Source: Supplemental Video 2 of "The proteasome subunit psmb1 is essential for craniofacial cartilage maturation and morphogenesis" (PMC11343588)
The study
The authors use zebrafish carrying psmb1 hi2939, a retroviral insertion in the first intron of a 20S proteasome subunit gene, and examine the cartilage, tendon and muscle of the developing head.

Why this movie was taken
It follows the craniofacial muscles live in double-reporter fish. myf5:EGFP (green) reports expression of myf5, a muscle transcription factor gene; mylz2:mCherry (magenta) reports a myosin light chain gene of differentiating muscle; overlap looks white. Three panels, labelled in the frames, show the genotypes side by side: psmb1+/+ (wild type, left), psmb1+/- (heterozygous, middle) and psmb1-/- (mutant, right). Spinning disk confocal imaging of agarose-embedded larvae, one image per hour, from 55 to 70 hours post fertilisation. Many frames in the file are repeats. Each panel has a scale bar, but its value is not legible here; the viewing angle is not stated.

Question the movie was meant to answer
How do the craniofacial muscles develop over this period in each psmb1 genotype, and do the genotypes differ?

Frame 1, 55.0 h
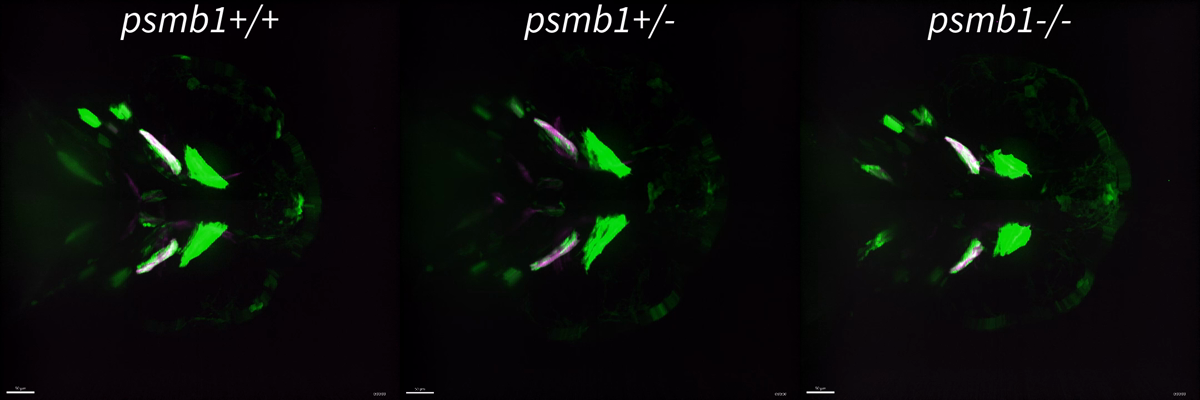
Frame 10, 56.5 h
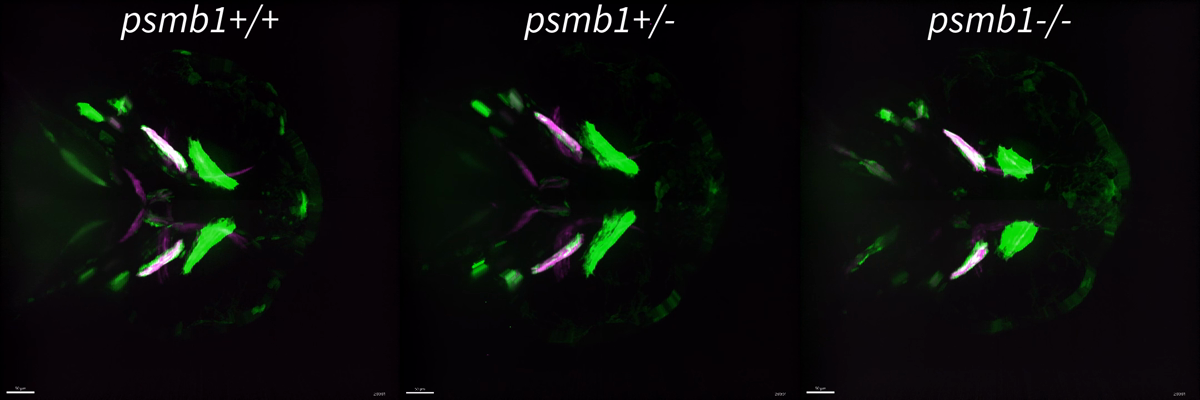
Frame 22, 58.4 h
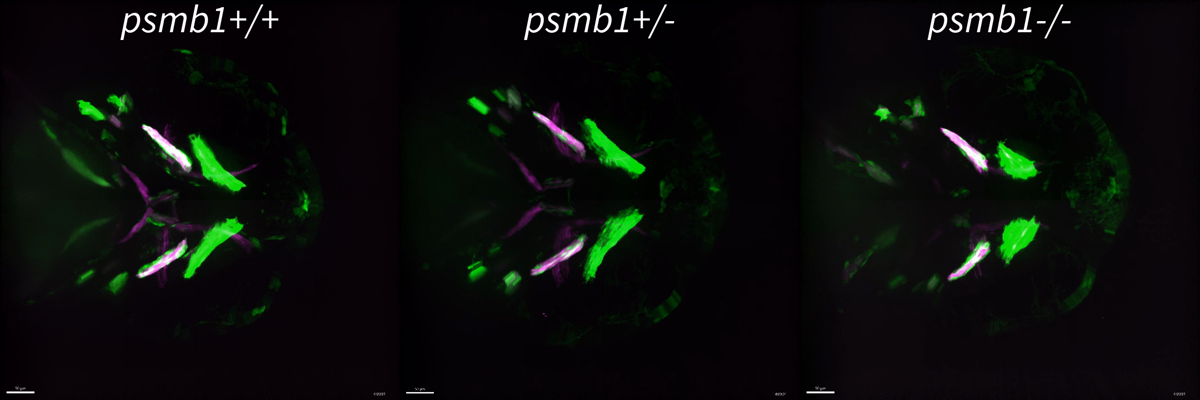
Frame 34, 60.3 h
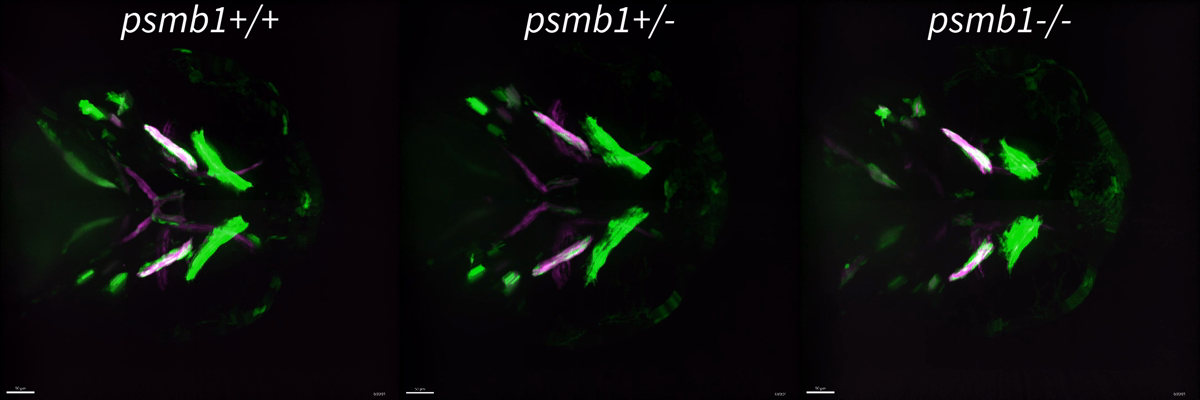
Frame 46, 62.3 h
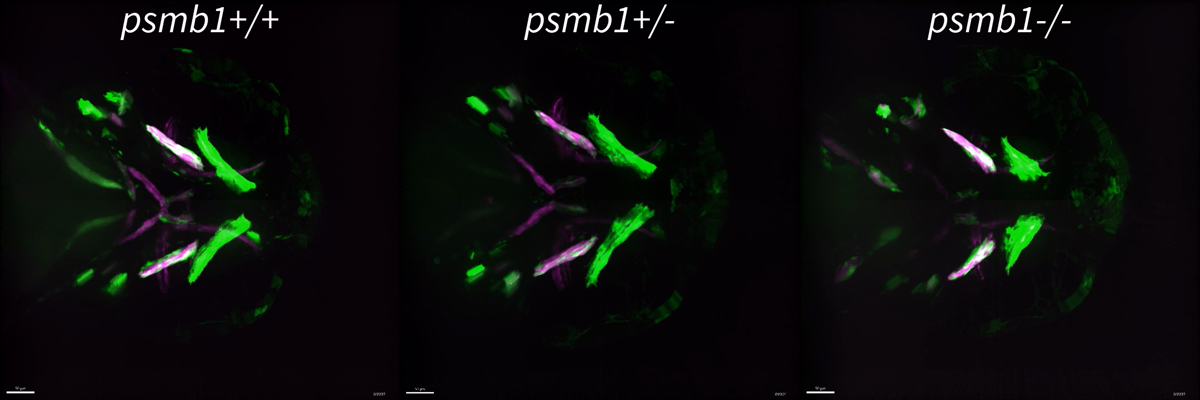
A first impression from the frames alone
Proteasome loss affects muscles unequally: midline and broad muscles lag while the narrow pair is nearly spared. Seen: at 55 h the mutant's narrow pair already carries both reporters and keeps lengthening. Its broad pair is short and blunt, and its midline strands are traces that become clear only after about 63 h. Known: the 20S proteasome is needed in every cell, so a uniform defect would be the simple expectation. Inference: muscles formed while maternal proteasome remains may be spared, or the lagging muscles may depend on midline tendon and cartilage sites that fail. A uniform developmental delay does not easily explain a narrow pair close to normal beside midline strands that run many hours late.

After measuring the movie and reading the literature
Proteasome mutant slows some jaw muscles, spares one
In one filmed zebrafish mutant for a proteasome gene, the probable jaw-closing muscle runs about 2 to 5 hours late while throat-midline muscles and a front pair near the eye run about 6 to 11 hours late, much as the authors already report for late-forming muscles.

What cannot be tested comes first. The movie shows one fish per genotype, begins at 55 h, and carries no measure of proteasome activity. Cause and generality therefore stay open; the two body sides are the only replicate.

Zebrafish jaw muscles differentiate in a set order. In wild type the jaw closer (adductor mandibulae) makes myosin at 53 hours, the throat-midline interhyal and hyohyal at 58, and the intermandibularis muscles at 62. The first reader saw that the psmb1 mutant's muscles are not equally affected, and in this fish that is right. Measured to the same wild-type stage, the narrow pair is about 2 h late (up to 5 h on one side at the next stage), the broad front pair 6-11 h and the midline strands 9-11 h, in that order in 2 of 2 sides. One delayed clock would give one lag. The heterozygote stays mostly within 2 h, reaching 4.6 h for one midline measure.

Some results narrow the claim. Two further strands lag too, so the narrow pair is the exception rather than one of two balanced classes. Its signal is saturated, and it is still shorter than wild type: 82% at 55 h and 93% at 70 h.

By position the narrow pair is probably the adductor mandibulae; the midline strands are interhyal and intermandibularis posterior, with the hyohyal missing. The broad pair may be an oblique eye muscle. These identities are inferred.

I favour, at about even odds, that muscle differentiated before about 55 h is protected while later muscle is slowed. Against this, the posterior pair, probably the sternohyoideus, also starts at 53 h in wild type, yet is short and broken in the mutant. The late intermandibularis looks better kept than the interhyal in Fig 6F. Attachment failure is therefore a strong rival: tendon cells fail to coalesce and the ceratohyal fails to extend in the companion movies, and psmb1 restored in sox10 cells partly restores muscle.

The paper already draws the main conclusion from this movie: later-forming muscles, specifically the hyohyal, are more severely affected. It also raises maternal compensation and tests the neural-crest contribution. Figures 5B and 6F show the lateral muscle still present, and Supplementary Figure 5 gives only bulk muscle genes. What remains is small: lags per muscle in one fish, an early muscle that breaks the rule, and a front pair already short at 55 h. Measuring eye-muscle length against eye size in several mutants would test that last point.

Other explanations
1. Failed tendon/cartilage attachment decides which muscles suffer (about 35% as main cause). For: in the other movies mutant tendon cells do not coalesce and the ceratohyal fails to extend; sox10-driven psmb1 improves tendon and gives rudimentary hyohyals; the early sternohyoideus is broken; intermandibularis is relatively kept. Against: rescue is partial and the midline's late mCherry onset is a differentiation lag. The per-muscle attachment test cannot be run here.
2. Tilt, depth, exposure or display differences (about 10%). For: one fish each, unequal background (red median 9, 4, 11), a stitched seam, saturation. Against: both sides agree, head extents are similar, the midline later brightens in the same view, and fixed mutants show a similar pattern.
3. Uniform delay or slowing (about 5%). For: the authors mention a general 1-2 h delay; side 1 narrows the gap (4.7 v 8.0 v 10.5 h). Against: order kept in 2 of 2 sides at the two levels compared. The movie has no wild type younger than 55 h, so the direct test cannot be run.

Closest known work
PMC11343588 (source, opened) is nearest: same movie, same principle that late-forming muscles are worse. Left as new: per-muscle lags in one fish, the early sternohyoideus as an exception, and the unmentioned front pair. PMC2270811 (opened by passages): wild-type order, adductor and sternohyoideus 53, interhyal/hyohyal 58, intermandibularis 62 hpf; no mutant. PMC9746913 (opened by passages): same psmb1 mutant, craniofacial defects and reduced eye size at 4 dpf; no muscle analysis in the passages returned. PMC9326545 (opened by passages): acetaminophen, many head muscles absent with cartilage defects; different cause. PMC3158757 (opened by passages): retinoic acid/IGF disruption affects oblique eye muscles and jaw; different cause.

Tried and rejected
Largest component without seeded boxes: the het narrow pair jumped to midline muscle at frame 94, replaced by boxed measures. First interhyal box, mutant side 0, was contaminated early by the narrow pair; redone with a medial mask. Narrow-pair mCherry level: saturated, not used. mCherry inside the broad pair: low in all genotypes, possibly bleed-through, so not used as evidence of timing. Eye size: only the whole head outline could be measured, and it is similar. My first het tolerance of 2-3 h was too tight; it reaches 4.6 h for the midline. Searches for proteasome and eye muscle, and early-spared versus late-lost head muscles, found no closer paper.

